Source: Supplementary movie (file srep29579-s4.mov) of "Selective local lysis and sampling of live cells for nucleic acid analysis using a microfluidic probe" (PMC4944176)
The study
The authors bring a silicon-glass probe head close to living adherent human breast cancer cells without touching them. It injects and aspirates liquids through four apertures, aiming to lyse chosen cells and collect their DNA or RNA.

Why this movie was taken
It demonstrates probe operation, seen live from below on an inverted microscope. An opening card labels apertures I1, I2 (injection), A1, A2 (aspiration), the inner and outer hydrodynamic flow confinements (HFC), and 100 and 200 µm dimensions. The inner HFC carries the lysing liquid (NaOH for DNA, or a detergent/proteinase K buffer for RNA; which one is used here is not stated). The outer HFC carries shielding liquid, normally with rhodamine B to make it visible. Green is a dye in the cells, probably CellTracker Green in an MCF7 monolayer (not stated for this file). The head is usually about 50 µm above the slide and can be scanned sideways. Frame timing and playback speed are not given.

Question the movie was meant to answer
What happens to the cells beneath the probe, and to those around it, as it operates?

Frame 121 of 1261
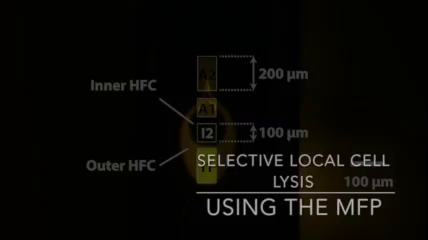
The system is a sheet of living breast cancer cells, probably MCF7, an epithelial line whose cells grip the substrate through integrins and one another through cadherin junctions. Each intact plasma membrane keeps cytoplasm in and the medium out. If the label is CellTracker Green, live cells trap it by converting it into a form that cannot cross the membrane, so sudden local loss of signal would suggest that cells had been breached or detached.

The experiment will expose a small patch to lysing liquid. NaOH would disrupt membranes and denature proteins and DNA; the alternative buffer would dissolve membranes with detergent while proteinase K digests proteins. Injected liquid is drawn back through the aspiration apertures, which should carry off released contents and spare neighbouring cells. The test is whether death stops at the edge of the inner confinement.

No cells can be assessed yet: the opening title and labelled diagram overlap in a dim cross-fade. The diagram does show the intended exposure, with shielding liquid, normally marked by rhodamine B, spreading from I1 around a dark pocket at I2 and narrowing toward A2. That pocket, roughly one to two hundred micrometres wide, would cover perhaps dozens of cells.

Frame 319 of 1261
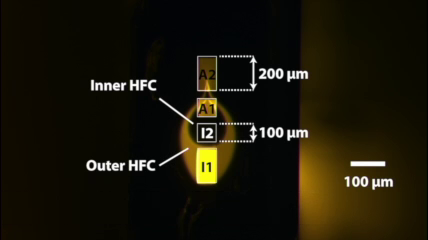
No response by the cells can be read yet: none are discernible, and the confinement pattern holds the same shape throughout. This is in effect a held still, so it cannot establish that the flow was stable over time.

The now-clear image does show how exposure would be restricted. Shielding liquid, presumably marked by rhodamine B, surrounds an unlabelled pocket at I2. Their fairly sharp border suggests laminar streams mixing mainly by diffusion. Marker also reaches A1 as well as A2, so released DNA or RNA entering A1 would probably travel with some shielding liquid. If the lysing liquid is NaOH, hydroxide diffuses much faster than rhodamine, so the chemical edge felt by cells could be blurrier than the visible one.

The scale bar and aperture dimensions differ about twofold. The labels match a known MFP head, with outer apertures of 100 × 200 µm and inner ones of 100 × 100 µm (PMC4853442), so they are probably the better guide. The pocket is then about 160 µm wide, enough to cover roughly fifty cells if each spans about 20 µm.

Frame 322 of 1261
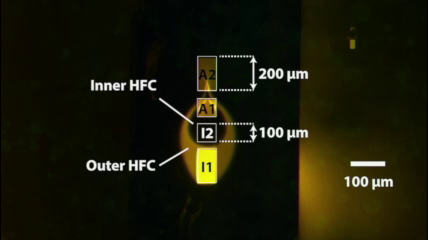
The cells have not visibly responded. The first faint cell-dye signal appears because the diagram is dissolving into a new scene, and cells do not take up dye across a whole field within three frames. The labelled confinement pattern keeps its shape beneath the fade, so this is neither a change in flow nor evidence of lysis.

The incoming scene holds two views. The small bright rectangle with dim structure beside it resembles injection aperture I1 and its neighbours at about one quarter of the diagram's size, so it probably belongs to a separate, low-magnification view of the probe. The faint mottling across the rest of the field is coarser than cells would appear at that low magnification, so it probably reflects single cells or small groups in a closer view of the sheet. A field that also includes unexposed cells would serve as an internal control, so loss of dye confined to the probe's footprint could be told apart from general bleaching or dye leakage. Membrane integrity cannot be judged yet.

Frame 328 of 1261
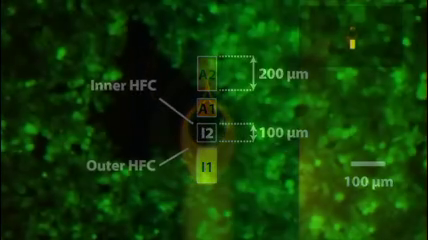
The cells appear as a crowded, mostly intact sheet that still holds its dye, so most plasma membranes were probably sound when this scene was recorded. Whole-field brightening comes from the continuing dissolve, not dye uptake. Signal differs from cell to cell, probably through differences in loading, retention and thickness; the small, brightest bodies may be rounded cells seen through more cytoplasm.

A dark, irregular patch beside the fading diagram lacks labelled cells. It is already there as the sheet emerges, so its formation was not seen. It could be a natural gap, a site of earlier lysis or detachment, or partly shadow; its ragged shape does not match the rounded inner pocket.

Individual cells are resolved in this view, and the low-magnification probe image sits in a separate inset. The confinement drawn over the cells belongs to the outgoing diagram, so their exposure to lysing liquid cannot yet be judged.

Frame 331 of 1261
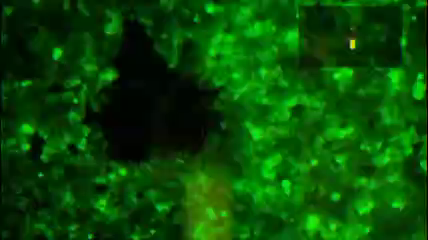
The cells did not visibly respond over these frames; the last of the diagram has cleared to show a sheet that already contains a cell-free or dye-free patch. Its apparent extension toward the former I2 label is uncovering, not new lysis. Cells keep their dye almost up to its ragged edge, suggesting that whatever emptied it acted locally and left most neighbouring membranes intact.

The rhodamine-marked band just beside the patch is probably I1, enlarged a little over twofold relative to the diagram. If I1 is 100 µm wide, as in a comparable MFP head (PMC4853442), single cells measure roughly 20 µm, reasonable for MCF7, and the patch, about 0.05 square millimetres, could be missing on the order of a hundred cells. Labelled cells persist over the band, fitting a harmless shielding stream.

I leaned too heavily on shape earlier: the patch's leading edge reaches where I2 and A1 should be and most of it trails to one side, so sideways scanning of the lysing liquid could have made it. A pre-existing gap remains possible, and the dimmer cells between patch and band may be leaking dye or lie under uneven light.

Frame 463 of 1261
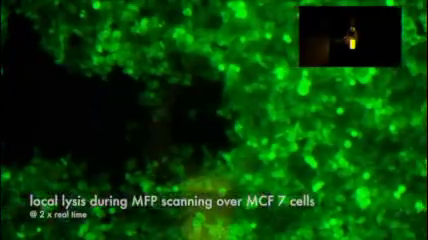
The MCF7 cells are now being lysed as they pass beneath the probe. The sheet travels about 250 µm, some ten cell widths, while I1's rhodamine band stays put; the old gap's far end rides along with the cells, yet its leading edge remains at the probe, so the dye-free track lengthens. This supports scanned lysis over a pre-existing gap for the newly emptied stretch. The caption confirms local lysis and twofold playback.

Clearance is uneven. Dim cells noted earlier near I1 soon vanish, the front then drifts away with the sheet as incoming cells persist, and dark holes finally open among them and merge. A faint, presumably rhodamine-marked arc across the emptied area, probably the inner pocket's downstream border, swings about two cell widths downstream while the front falls back, then returns as the holes open. The lysing pocket itself therefore probably shifted, and cells may also need a threshold exposure before contents escape and clumps detach. Dim cells left behind the new pocket may be survivors or incompletely lysed remnants.

Cells ahead keep their dye and arrangement, as do those crossing I1, so visible damage remains local. Dye loss alone cannot show that DNA or RNA was captured.

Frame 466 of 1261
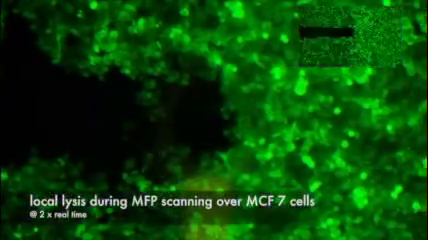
The MCF7 cells keep moving toward the probe, and lysis has not visibly spread beyond its path. The sheet advances only about a quarter of a cell width, the front stays beside I1, and cells ahead keep their dye. The dim remnants behind the new pocket ride along with the sheet and persist, so they are attached to the substrate rather than being released contents caught in the flow.

The inset has switched to a wider view of a labelled cell sheet with a long, narrow, dye-free track ending among intact cells. This track did not form within three frames; it was probably left by a scan, either this one or another. Its nearly parallel sides suggest a lytic footprint of fairly constant width, perhaps several cells across, with the sharp borders expected if aspiration removes the lysing liquid before it diffuses far. The ragged edges in the main view probably reflect whole cells or clumps detaching. Dye loss still does not distinguish lysis from detachment of intact cells.

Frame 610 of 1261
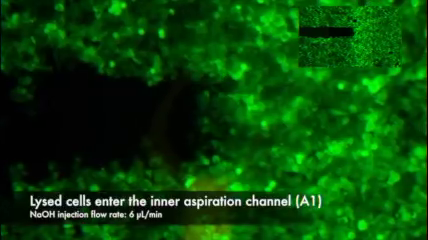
The MCF7 sheet is being destroyed at nearly the rate it arrives. It passes the probe steadily by about ten cell widths, yet the lysis front ends only about two widths further downstream. The front advances in bursts: it drifts with the sheet, jumps back by about two cell widths as a group of cells clears, then drifts again. The shield arc shifts by only about half a cell width meanwhile, far less than in the earlier swing. This supports a threshold: each cell probably tolerates NaOH briefly before its membrane and adhesions fail. Cells at the front are now dim but still in place, probably leaking dye before removal.

The caption names NaOH, settling the choice of lysate: hydroxide hydrolyses lipids, denatures proteins and separates DNA strands. In the wider inset, the sheet slides toward and past the end of the dye-free track while that end stays put, so the inset shows lysis in progress during a scan rather than an old track.

Some remnants have faded, but one clump rides away still labelled, suggesting exposure ended before lysis. Flanking cells keep their dye. Entry into A1 is the caption's claim; no labelled material is visible going there.

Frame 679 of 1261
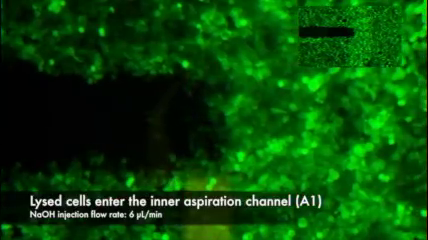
The MCF7 cells are cleared slightly faster than they arrive: about five to six cell widths of sheet pass steadily, and the front ends up to a cell width further upstream. It advances by one to two widths around the middle of the interval, then drifts partway back with the sheet. The dim cells at the old front vanish first, then a surviving strand thins and disappears. That order fits leakage preceding removal, with NaOH probably weakening membranes and adhesions cell by cell. The shield arc stays put through this round, so no visible shift of the pocket is needed to explain it.

One bright object, the size of a cell or pair, briefly crosses the emptied track. It first appears over the flanking cells beside I1, downstream of the shield arc, and moves toward the far side and against the sheet's motion, speeding up to several times the sheet's pace, so it is loose in the flow. Its retained dye suggests an intact cell, but its path starts outside the lysing pocket, so it was probably already loose or plucked from the border rather than released at the front. It then disappears, perhaps through aspiration or leaving focus; entry into A1 is not shown.

Flanking cells remain labelled and in place, so visible damage stays confined.

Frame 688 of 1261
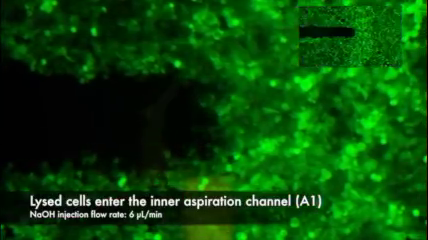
The MCF7 sheet rides about three-quarters of a cell width further past the probe, and the lysis front drifts back slightly with it, so cells are briefly arriving faster than NaOH removes them. A few dim cells at the front fade a little more, probably leaking dye through failing membranes, but no new group clears. Such a pause is expected if each cell needs a minimum exposure. Flanking cells keep their dye.

The inset is more informative. It switches briefly to the shield-marked probe and then back to the cell sheet, and the dye-free track lines up with the dark pocket beside I1, ending near I1's position. If both views share field and scale, as matching proportions suggest, the lysed width is set by the inner confinement, somewhat less than twice I1's width, close to the main view. Hydroxide therefore probably diffuses little past that border at lethal strength before aspiration, though sublethal stress in neighbours would not show with this dye.

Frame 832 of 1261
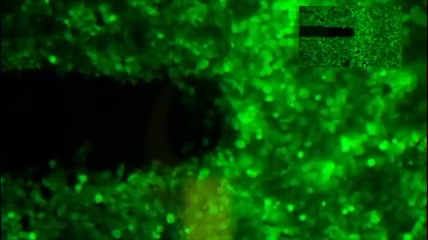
NaOH continues to remove MCF7 cells about as fast as the sheet brings them in. Roughly ten more cell widths pass at a steady pace, yet the front still ends near I1's upstream edge. Clearance again comes in rounds: twice, arriving cells at the front dim into a broken fringe of separate remnants, which then thin out before the next cells follow. Steady transport with patchy loss fits each cell needing its own exposure before its membrane and adhesions fail, although flow fluctuations remain possible.

Flanking cells, including those at I1, keep their dye and positions, and the track stays about as wide, so lethal exposure remains laterally confined. These cells look dimmer downstream of I1, but the step stays fixed as cells cross it and extends far from the track. It is therefore probably optical, which weakens my earlier suggestion that dim cells near I1 were all leaking; only the fringe that fades and vanishes supports leakage. No labelled material is visible entering A1.

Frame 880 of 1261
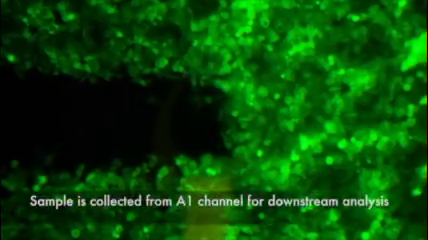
NaOH keeps pace with the MCF7 cells arriving beneath the probe. The sheet advances steadily by about three and a half cell widths, yet the front ends close to where it began. Clearance is again uneven: cells in the half of the front nearer I1 clear first, briefly opening a notch upstream, which is lost as neighbours clear and new cells arrive. Bright cells that began just ahead of the front are gone, leaving a cleaner edge with fewer dim remnants, so cells probably pass quickly from intact to removed once exposed enough.

Flanking cells stay labelled and in place, so lethal exposure remains confined. Opposite I1, brighter cells now reach further downstream, suggesting that the brightness step I called optical partly reflects the cells themselves.

The caption reports collection from A1, but no labelled material is seen entering it. DNA is the likely target, because alkali separates its strands but breaks RNA's backbone.

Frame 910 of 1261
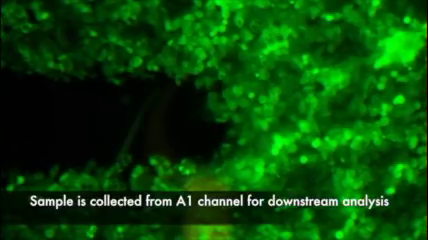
NaOH keeps clearing MCF7 cells about as fast as they arrive, but most of the loss is again in the half of the front nearer I1. The sheet passes by roughly two cell widths. In that half, arriving cells dim, holes open between them, and a last curved strand of remnants disappears, leaving the edge nearly where it began. Cells in the far half mostly ride downstream with the sheet, still labelled. The repeated asymmetry suggests uneven exposure across the pocket, though local differences in adhesion remain possible.

Just after the remnants clear, a faint, thin streak spans the emptied track, reaching from the flanking cells beside I1 toward the opposite edge. It lies downstream of the shield arc, outside the lysing pocket, on much the same kind of path as the loose bright object seen before. A loose cell or fragment blurred by fast motion in the surrounding flow is therefore the likelier reading. Lysate or sticky DNA drawn out from the front is not excluded, but neither the streak's source, composition nor entry into A1 is shown.

Flanking cells stay labelled and in place.

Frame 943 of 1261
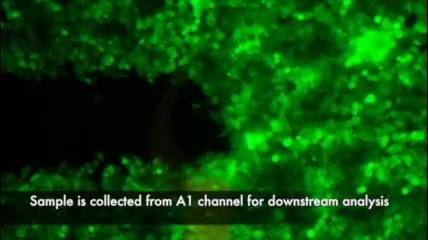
NaOH now clears the MCF7 cells in the far half of the front, the ones that mostly rode downstream before. While the sheet passes by a little over two cell widths, these cells dim, break into a fringe of separate remnants and largely vanish, so that edge ends close to where it began instead of riding away. The half nearer I1 clears in an early burst, then its edge drifts back with the sheet. This weakens my idea of a persistent asymmetry: cells farther from I1 do reach a lethal dose, perhaps later or in alternation.

During that burst, a bright clump just ahead of the front changes abruptly from a tailed to a more compact shape while keeping its dye. It probably lost a cell or recoiled as neighbours let go.

The streak across the track is gone at once, but a shorter one follows further downstream and a fainter one later runs along the shield arc itself. The arc persists throughout, so these are probably loose objects or threads passing in the flow, not a flow boundary; their destination is not shown. Flanking cells remain labelled and in place within the sheet.

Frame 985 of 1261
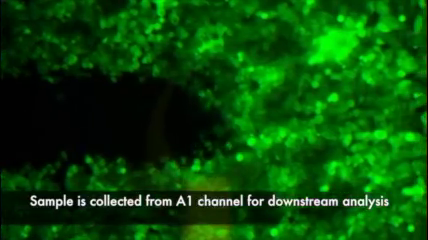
NaOH removes MCF7 cells in another two-stage round, keeping the front close to where it began while about three cell widths of sheet ride past. First, the bright clump that had just become compact disappears abruptly, while neighbouring cells immediately upstream stay labelled and dimmer cells remain about where it lay. It may have been piled-up cells peeled off by the flow, or its membranes may have ruptured together; neither its dye nor its DNA is seen reaching A1. The front then drifts with the sheet before its cells dim, dark gaps open between them, and scattered remnants are left across both halves, again arguing against a lasting asymmetry.

Cells at the corner between the front and I1 also dim and separate, leaving a more ragged track border. They probably graze the edge of the inner confinement and receive a marginal dose. Beyond this fringe, flanking cells keep their dye and arrangement, so visible damage remains local.

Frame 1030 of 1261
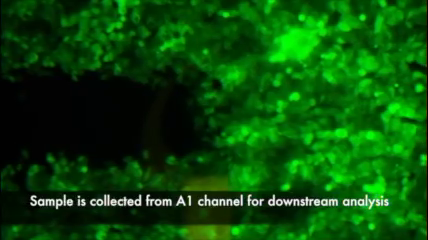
The MCF7 sheet now supplies cells faster than NaOH removes them, so the lysis front falls back toward the shield arc. While about three and a half cell widths pass by, the front first nearly holds its position as remnants near I1 clear. It then drifts downstream by roughly one to two cell widths in the far half, and less near I1. This is the lag half of the cycle seen earlier, with cells probably needing a minimum alkali dose before membranes and adhesions fail. The shield arc shifts by less than half a cell width, so only a small change in the pocket is visible, although weaker or uneven flow could still contribute.

Loss continues during the lag. At the corner beside I1, one bright cell disappears and another shrinks and dims while riding along, consistent with a marginal dose there. Many cells now at the front are dim, probably leaking dye or partly shaded by the brightness step.

Beyond this fringe, flanking cells remain labelled, and no labelled material is seen entering A1.

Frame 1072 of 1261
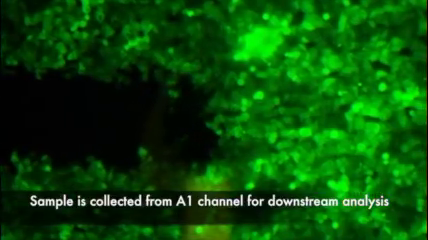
NaOH now catches up with the MCF7 cells that had built up during the lag. The sheet rides about three cell widths past the probe, yet the front ends up to about a cell width further upstream in the far half and one to two or more further near I1, where a notch opens. Most loss comes in one burst: dark holes open among dim cells, merge around a broken strand of remnants, and the strand mostly vanishes before the cleaner edge drifts back slightly.

The early holes near I1 open upstream of remnants that have been under the probe longer. That weakens my simple picture of each cell failing once its dose is reached; adhesion or resistance probably also differs, or the lysing pocket briefly shifts upstream. During the burst a small labelled remnant at the I1 corner shifts across the flow, off the sheet's course, and is then gone, so it probably tore loose while still holding dye.

A small labelled group at the far border survives the burst and rides along with the sheet, so it is still attached. Cells further ahead keep their dye and arrangement, so visible damage remains local. No labelled lysate is seen entering A1.

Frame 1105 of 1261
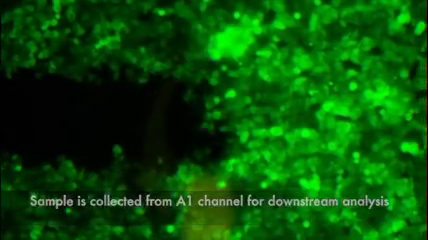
NaOH carves further into the MCF7 sheet near I1 while only about keeping pace in the far half. The sheet rides roughly two and a half cell widths past the probe. Near I1, front cells dim, dark gaps open between them and the remnants thin away, leaving the edge up to a cell width further upstream. The far half ends slightly downstream, fringed by separate, still-labelled cells. The two halves are again out of step, fitting local differences in dose or adhesion rather than a fixed asymmetry.

The small labelled group that survived the last burst disappears as it reaches the shield arc. Its survival was therefore only temporary: its adhesions or membranes had probably been weakened and then gave way. Faint remnants riding across the arc's base make it look brighter for a while, but the arc stays in place and is dimmer by the end, so no clear shift of the pocket accompanies this round.

A labelled cell cluster projecting from the I1-side border rides away still attached, so lethal exposure stays confined. No labelled lysate is seen reaching A1.

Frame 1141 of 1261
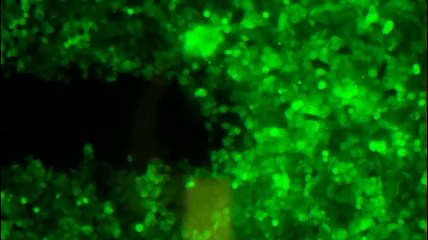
NaOH now loosens the far and middle parts of the front while the part nearer I1 mostly rides downstream. The MCF7 sheet passes by roughly two and a half cell widths. In the far half, leading cells fade first, then dark gaps open among formerly continuous labelled cells, leaving a broken fringe around a bright cell or pair that stays in place within the sheet. These neighbours probably differ in adhesion or membrane resistance. Near I1, the edge drifts back by about a cell width, reversing the last interval's pattern.

The shield arc also ends roughly one cell width further downstream, although I1 stays put. It had wandered little since the swing at the start of this scene, so the inner pocket has probably shifted again. This time only the part of the front nearest I1 retreats with it, so a flow shift may be one cause of the alternating clearance, alongside differences between cells.

The projecting cluster and labelled cells along I1's border stay attached as they ride past, so visible damage remains confined to the track and its fringe.

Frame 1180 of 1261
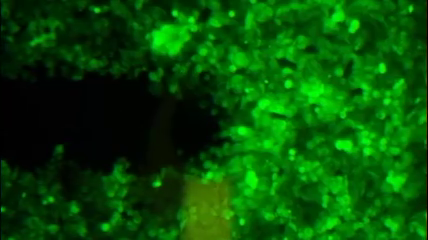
NaOH clears the centre of the MCF7 front in a quick burst, then the sheet brings the edge partway back. About three cell widths of sheet ride past. Early on, the loosened remnants in the middle vanish together, exposing a smooth, rounded edge of labelled cells, which then drifts downstream but still ends one to two cell widths further upstream than the old fringe. The bright cell or pair that had held on fades as it nears the far border, so it was delayed rather than resistant.

Cells at both sides lag, and the front now tapers: dim cells hang on along the far border and the edge nearer I1 drifts downstream. Cells crossing the middle of a rounded pocket probably spend longer in alkali than those grazing its sides.

The shield arc also returns upstream by over a cell width, but mostly after the burst. That weakens my suggestion that flow shifts trigger clearance; accumulated dose fits this burst better. Flanking cells, including the projecting cluster, stay labelled and attached.

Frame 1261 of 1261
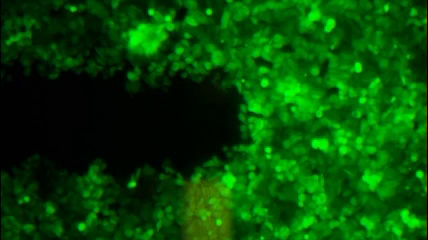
The MCF7 sheet stops moving beneath the probe, giving the cleanest test yet of whether lysis spreads. Cells first travel about two widths as the loosened middle of the front breaks up and vanishes, and clearance continues after the halt, leaving a blunter edge one to two widths further upstream. Dim stragglers near the far border are mostly removed while the sheet is still. A row of separate, rounded, dimmer cells remains at the edge; they are probably retracting or losing contacts after a marginal dose, and cells just behind them barely change.

The shield arc persists after the sheet stops, then swings upstream, becomes a faint haze and finally disappears. The inner flow was probably shifted or shut off, so the stable edge cannot be credited to confinement alone. As the arc swings, the last remnants in the pocket are swept away, and a labelled cell that had long clung to the I1-side border, well downstream, pulls free with its dye intact and is carried off into the track. Flow can thus detach weakly held cells without visible lysis.

No dye spread or other new holes appear among flanking cells, so visible damage ends local. Their later survival and DNA capture in A1 remain unshown.

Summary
MCF7 cells form an attached sheet whose intact membranes retain dye. The probe bathes a small patch in NaOH, which probably breaches membranes and dissolves adhesions, while rhodamine-marked shielding liquid surrounds it and aspiration removes both. After the title and diagram (frames 121-322), the sheet emerges by frame 331 with a dye-free patch already present. From then until about frame 1210 the sheet moves past the stationary probe at a steady pace, and arriving cells vanish, lengthening the track. Between frames 343 and 463 the shield arc swings about two cell widths downstream and back, and the front follows it. Afterwards clearance roughly matches supply but comes in rounds: front cells dim, gaps open between them, and remnants disappear. The front falls back around frame 1030, catches up by 1072, and clears centrally around 1150. The sheet stops at about 1210, the last stragglers go, and the edge is stable by about 1240, as the shield arc shifts and fades. The caption gives playback as twice real time; frame rate is unknown, so frame numbers are my only times.

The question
Partly answered. Cells beneath the inner pocket lose dye and disappear as the sheet passes, clearly from frames 331-463 and repeatedly until about 1235. Neighbours keep their dye and place in the sheet: a bright cluster ahead of the front at frame 1030 has ridden past beside the track, still labelled, by 1261. Flanking cells look dimmer downstream, but so do cells far from the track, so this is mainly optical. Cells crossing I1's shielding stream also remain labelled. The wider inset (frames 466 to about 850) shows a narrow track whose end stays put while the labelled sheet slides past. Visible damage is therefore local, with a ragged fringe; the clearest exception is a border cell pulled free, still labelled, when the flow changes (frames 1240-1246). Dye loss cannot separate lysis from detachment, and the movie shows neither neighbours' later survival nor DNA entering A1.

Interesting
1. Cells at the front fail unevenly, and some outlast neighbours that had less time under the probe (frames 1030-1072). Adhesion or membrane resistance may differ between cells. Flow shifts contribute too: front and shield arc move together at frames 343-463, but in one later round the front advances while the arc stays still (frames 610-679). Moderate confidence in the pattern, low in its cause. Test: image a pH dye, a membrane-integrity dye and labelled E-cadherin together at fixed flow.

2. Separate, rounded, dimmer cells line the final edge (frame 1261). They may be sublethally injured, retracting after alkali exposure or lost neighbour contact. Low to moderate confidence. Test: follow them for hours with propidium iodide, calcium and caspase reporters, against a mechanically scraped edge.

3. Some labelled cells travel loose without lysing. One enters the track from over the I1-side flank (frames 637-655), and a border cell tears free as the flow changes (1240-1246). Both start downstream of the shield arc, outside the lysing pocket, as do brief streaks at 910-913, which are therefore probably loose material rather than lysate from the front. Moderate to high confidence for detachment, low for DNA. Test: label membranes and DNA, image faster, and count intact cells in A1 and A2 samples.

